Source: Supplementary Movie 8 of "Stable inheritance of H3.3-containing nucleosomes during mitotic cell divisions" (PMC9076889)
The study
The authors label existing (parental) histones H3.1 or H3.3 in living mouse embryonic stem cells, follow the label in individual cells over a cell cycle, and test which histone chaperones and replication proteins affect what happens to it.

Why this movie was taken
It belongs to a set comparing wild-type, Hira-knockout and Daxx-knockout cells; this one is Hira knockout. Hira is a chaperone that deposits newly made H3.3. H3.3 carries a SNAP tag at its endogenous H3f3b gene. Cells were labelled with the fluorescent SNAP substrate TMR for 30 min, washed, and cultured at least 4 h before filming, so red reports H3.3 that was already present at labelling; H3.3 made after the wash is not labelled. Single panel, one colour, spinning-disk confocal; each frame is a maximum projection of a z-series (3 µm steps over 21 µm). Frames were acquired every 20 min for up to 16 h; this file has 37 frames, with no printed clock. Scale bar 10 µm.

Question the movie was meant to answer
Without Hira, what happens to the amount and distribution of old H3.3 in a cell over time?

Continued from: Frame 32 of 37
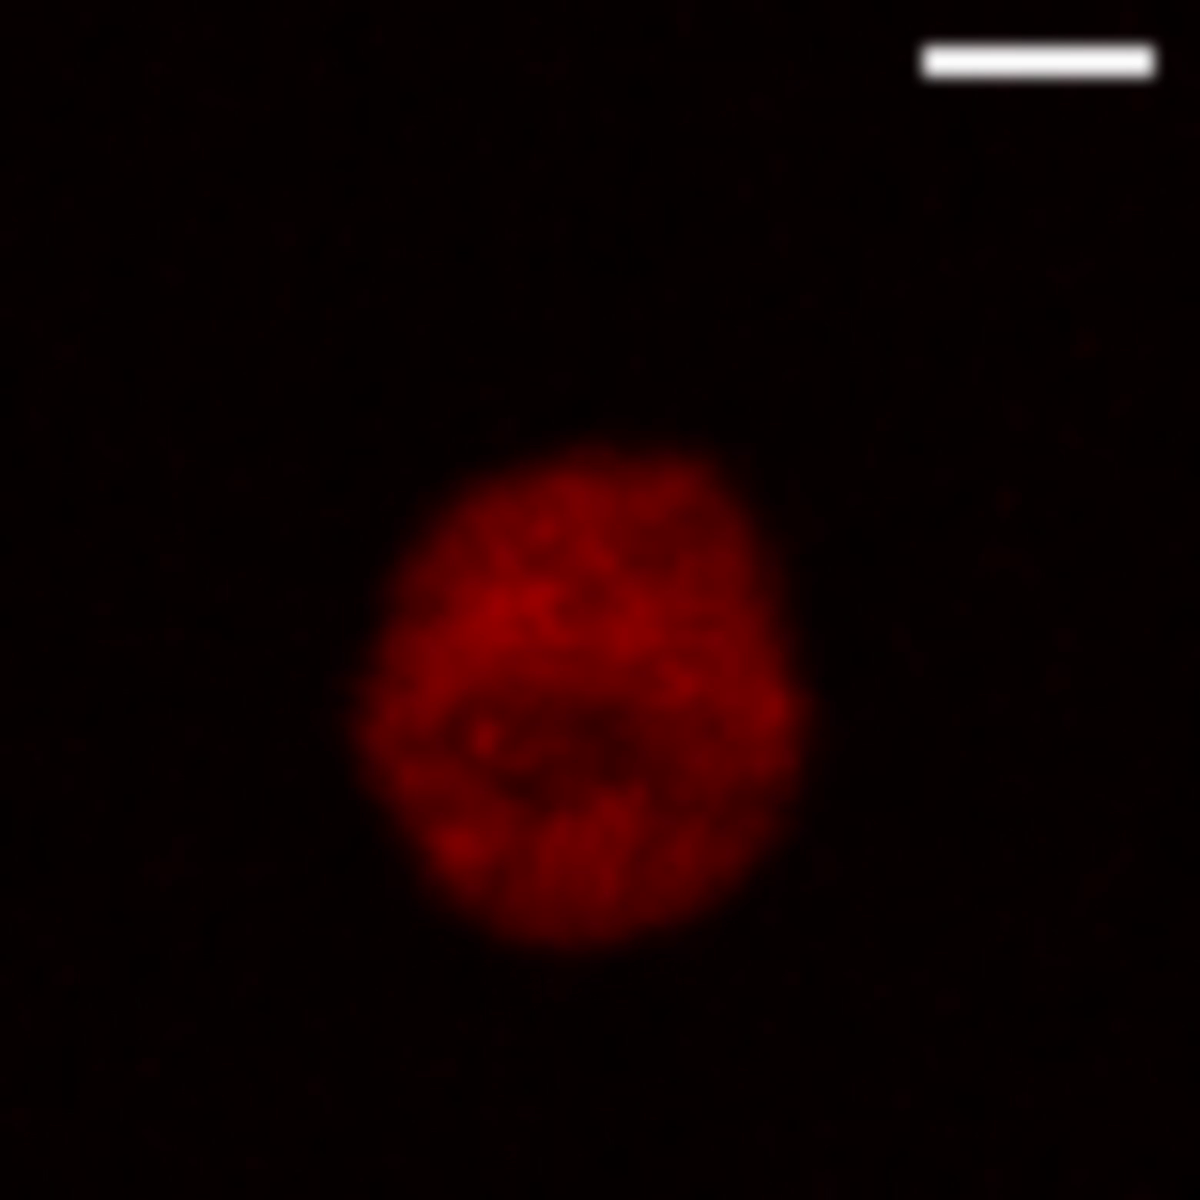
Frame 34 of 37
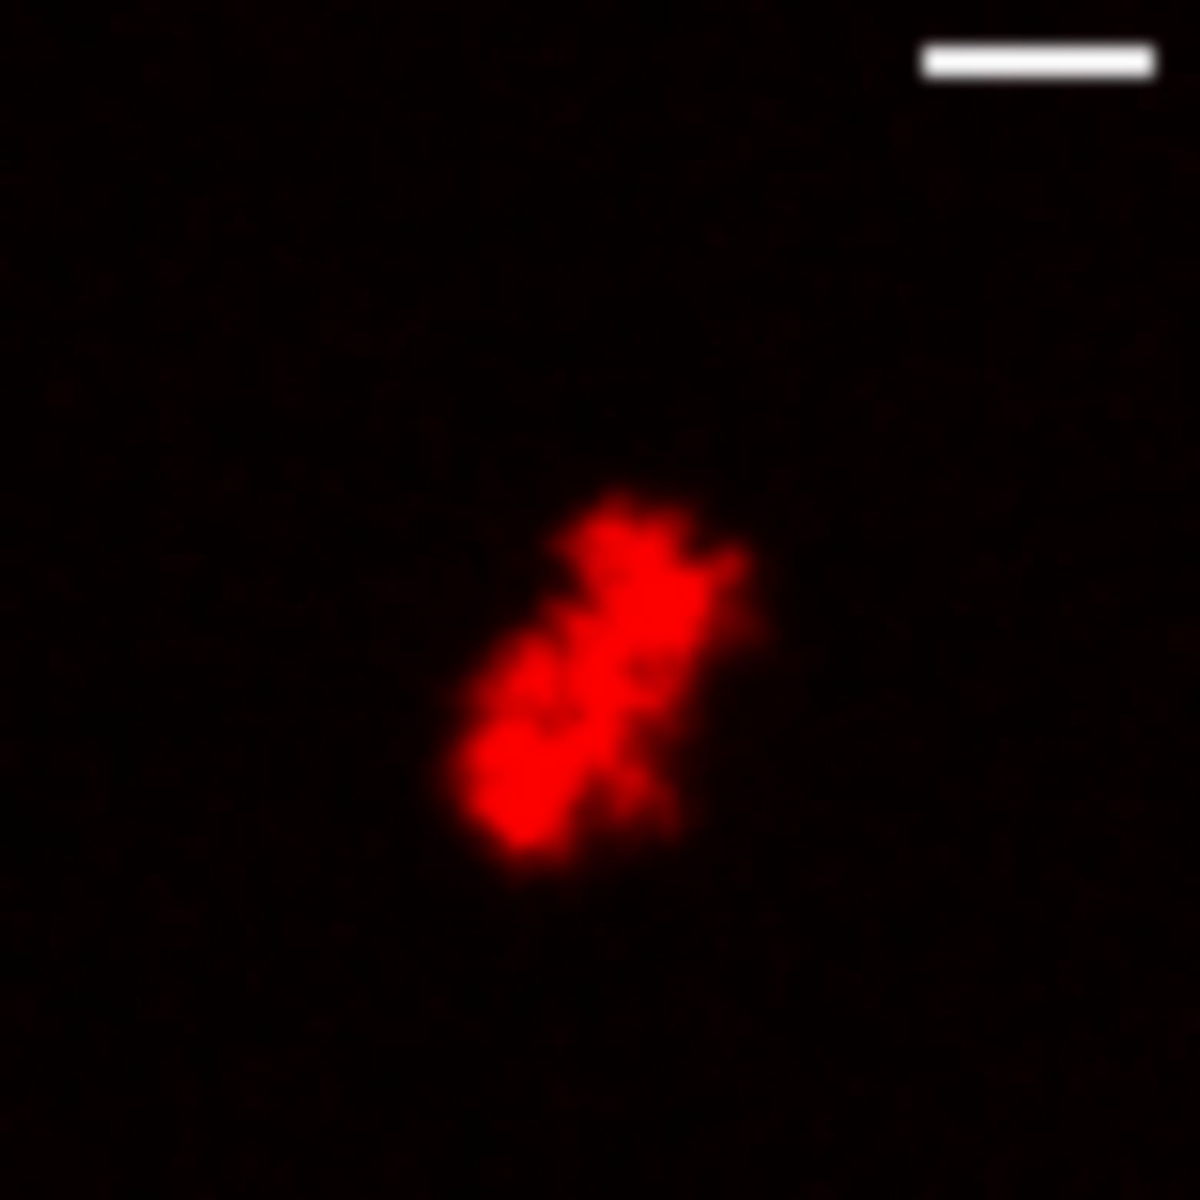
The cell enters mitosis, packing its replicated genome into condensed chromosomes that still carry old H3.3. In the first 20 minutes the nucleus draws in slightly, by about 7% in area, while its chromatin turns more granular and its rim crinkles, probably early prophase. In the next 20, the nuclear outline and nucleolus-like pockets vanish and the chromosomes gather into a ragged band about 17 by 9–10 µm, counting the arms that still project. This is probably late prometaphase or early metaphase, with unlabelled spindle microtubules aligning the chromosomes. Mitotic entry makes S/G2 growth a better explanation than flattening for the earlier enlargement.

TMR brightens sharply because compaction packs the old H3.3 into less space; newly made H3.3 cannot add signal, and about 15% of the chromosome area is saturated, so total amount can't be judged. The cytoplasm stays dark despite apparent envelope breakdown, strong evidence that the pool is chromatin-bound. Mouse embryonic stem cells in other work cycle in about 11–14 hours with short G1 in serum medium (PMC6541595), so much of S phase probably fell within these 11 hours, and substantial old H3.3 apparently survived replication without Hira.

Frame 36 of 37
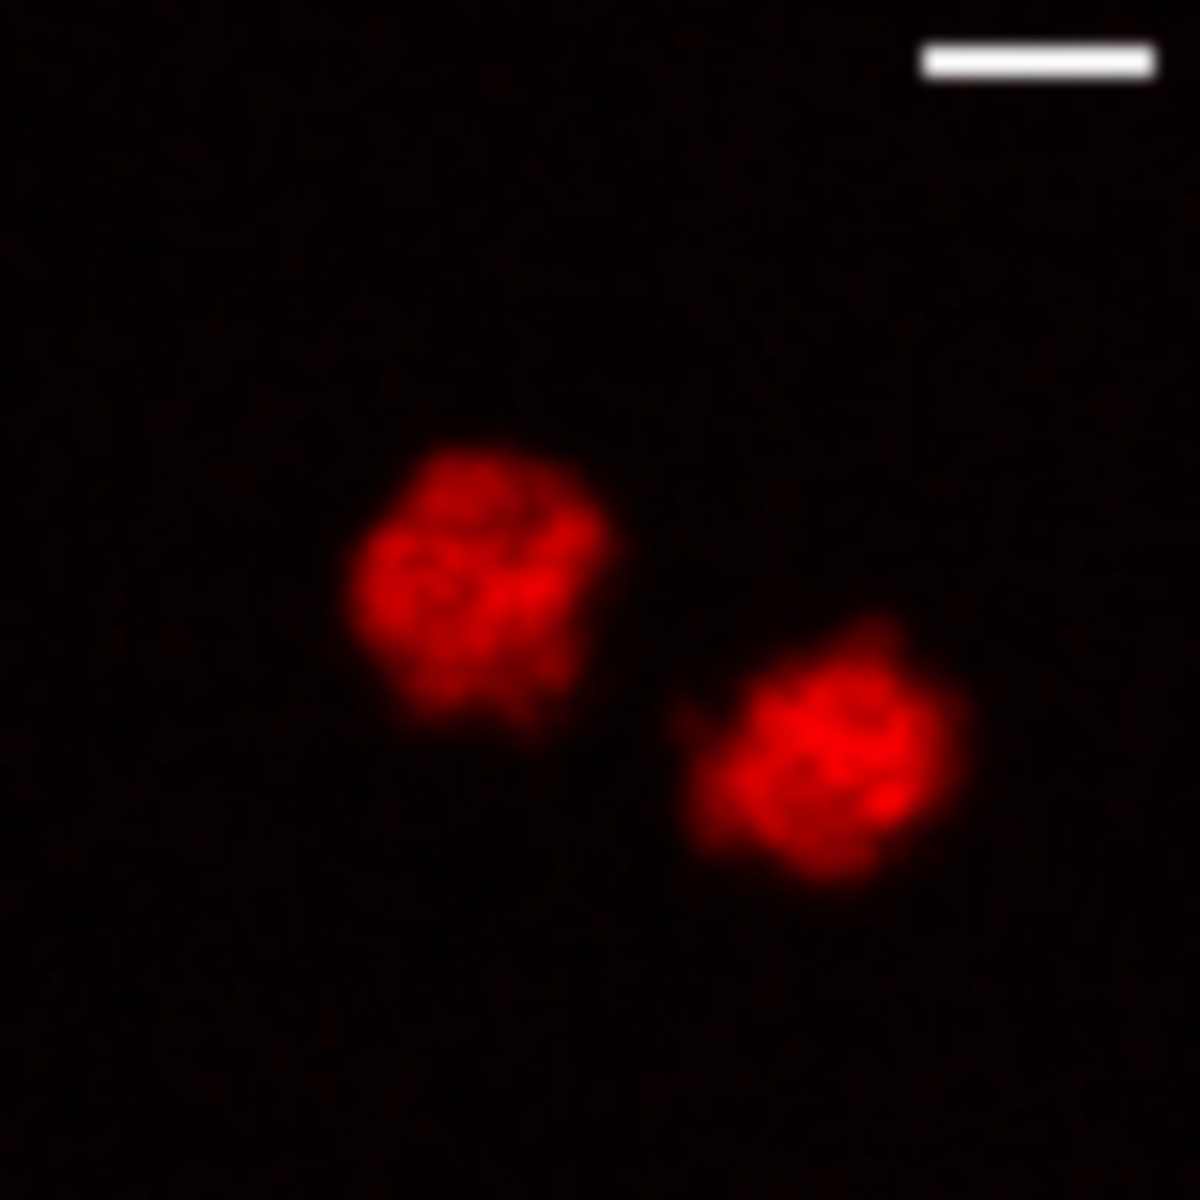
The cell finishes segregating its chromosomes, giving each daughter an equal share of old H3.3. For the first 20 minutes the chromosomes are still in a ragged plate, about 17 by 9–10 µm and turned by roughly 25°, probably as the unlabelled spindle rotates. Within the next 20, two chromatin masses of about 10–13 µm lie some 17 µm apart, separated roughly across the plate. Anaphase itself fell between frames, and cytokinesis can't be seen without a membrane marker.

Both daughters are probably in late telophase or very early G1: their chromatin is loosening into a mottled mesh, and TMR falls from its saturated mitotic level as the chromosomes unpack. Short projections, some facing the sister, may be chromosome arms not yet drawn in; no bridge is visible.

One daughter is brighter but slightly more compact, and the signal summed over each mass agrees to within about 2%, so the two have inherited old H3.3 evenly. Together they hold about as much as the mother did in interphase. Old H3.3 therefore stays on chromatin through mitosis without Hira, with no large loss at division.

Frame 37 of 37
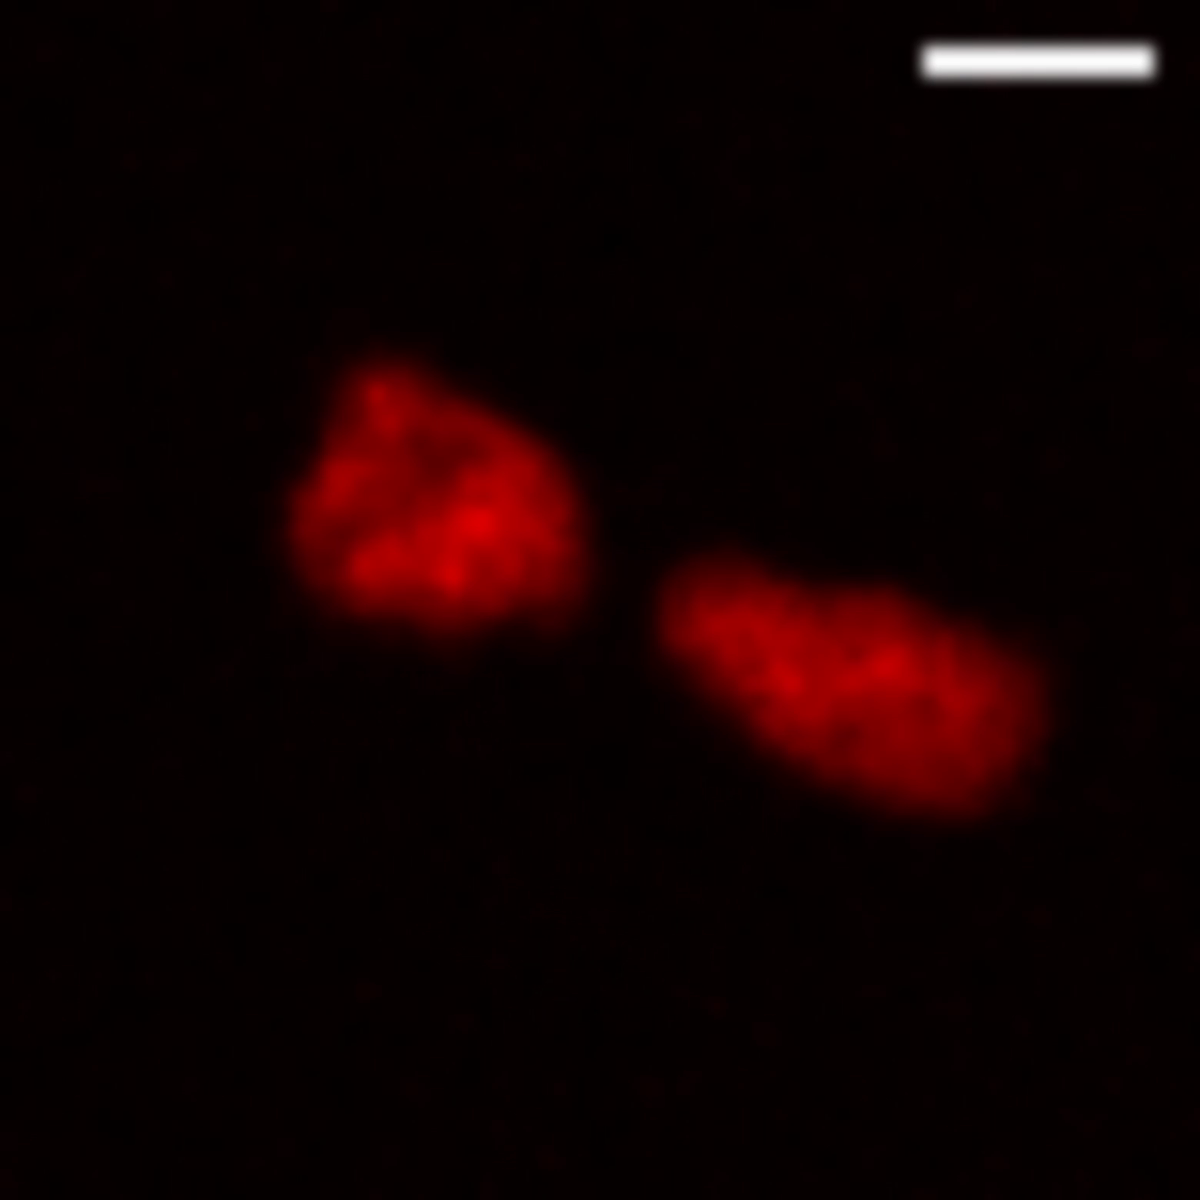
Both daughters are rebuilding interphase nuclei, probably now in early G1, with old H3.3 still held in their chromatin. Within 20 minutes the ragged projections are drawn in and the outlines smooth, as expected once a new envelope encloses the chromosomes and import swells the nucleus. One daughter reaches about 11 by 13 µm and shows a dim pocket, perhaps a nucleolus re-forming. The other stretches to about 18 by 9 µm, roughly along the division axis, probably as its cell spreads and pulls on a soft nucleus.

TMR dims in both as chromatin loosens over a larger area. The daughter that was brighter and more compact dims most, by nearly a quarter, so the two now look similar, and their summed signals still match to within a few per cent. Compaction, not unequal inheritance, made the earlier difference.

Over 12 hours, old H3.3 outlasts interphase and mitosis without Hira and reaches both daughters. Their combined summed signal is about 97% of the mother's at the start, so any gradual loss plus bleaching is small in this cell, unless the movie was corrected for bleaching. A summed maximum projection is only a proxy for total label, and one cell cannot settle small effects.

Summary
Old H3.3, covalently tagged with TMR, acts as a fixed pool: SNAP-H3.3 made after the wash stays dark, so the label can only be kept, moved, diluted or lost. In this Hira-knockout embryonic stem cell, chromatin holds the pool through about 10 h 20 min of interphase (frames 1–32). Meanwhile the soft nucleus repeatedly folds and recovers, and its outline grows from about 14 by 17 to 19 by 22 µm, probably through S and G2. Label per unit area falls by about a third, but the area rises enough that the signal summed over the nucleus stays within about 4% of its starting value. At 10 h 40 min chromatin coarsens, probably in early prophase. By 11 h chromosomes form a ragged band, and the label brightens as they compact. The plate persists at 11 h 20 min, and two separated daughter masses appear by 11 h 40 min. By 12 h both daughters have smoother nuclei, probably in early G1, with old H3.3 throughout. Retention through replication is inferred from mitotic entry, because no S-phase marker was present.

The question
This movie answers for one cell: without Hira, old H3.3 is kept. It stays spread across chromatin without lasting redistribution. The interphase dimming between frames 1, 21 and 32 matches the roughly 1.6-fold rise in projected area, so dilution is enough to explain it. The cytoplasm stays dark in mitosis (frames 34–35). The two daughters carry equal shares, to within about 2%, and together about 97% of the mother's first-frame signal (frame 37). In the companion movies the same sum ends about 8% up in the wild-type cell, which a fixed pool cannot truly do, and about 11% down in the Daxx-knockout cell; so single cells are uncertain by around a tenth, and the Hira-knockout cell cannot be told from wild type. A Mcm2-2A plus Pole4-knockout cell falls by nearly a fifth, so a loss of that size would show. Slower or local loss cannot be excluded: summed maximum projections are a proxy, chromosomes saturate in mitosis, any bleaching correction is unknown, and genes where HIRA normally recycles old H3.3 during transcription (PMC10907377) are not resolved.

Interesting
Old H3.3 fills most chromatin rather than only compact foci (frames 1, 6 and 21), much as in the wild-type companion movie. Daxx or other chaperones may deposit it broadly without Hira, or widely spaced planes may blur its pattern. I am fairly sure of the spread but unsure of its cause. Super-resolution imaging with DNA and ATRX markers, plus Daxx depletion, would test this.

The nucleus folds and recovers within 20–60 minutes (frames 3–4, 8–11 and 16–21). Wild-type and Daxx-knockout nuclei fold too in the companion movies, so Hira loss is not needed for it. Passing cytoskeletal forces on a soft envelope are likely, though rotation may contribute. Imaging lamin B1, actin and microtubules, with drug treatments, would show the source.

A large central dark zone appears in the last two hours or so before mitosis (frames 28–30), is lost at frame 31 and returns as a flattened oval at frame 32. Nucleoli may fuse in late S or G2, but such rapid coming and going points to turning or flattening of a nucleus seen in projection; I lean to the second. A fibrillarin or nucleophosmin reporter with a PCNA marker and finer z-steps would tell.

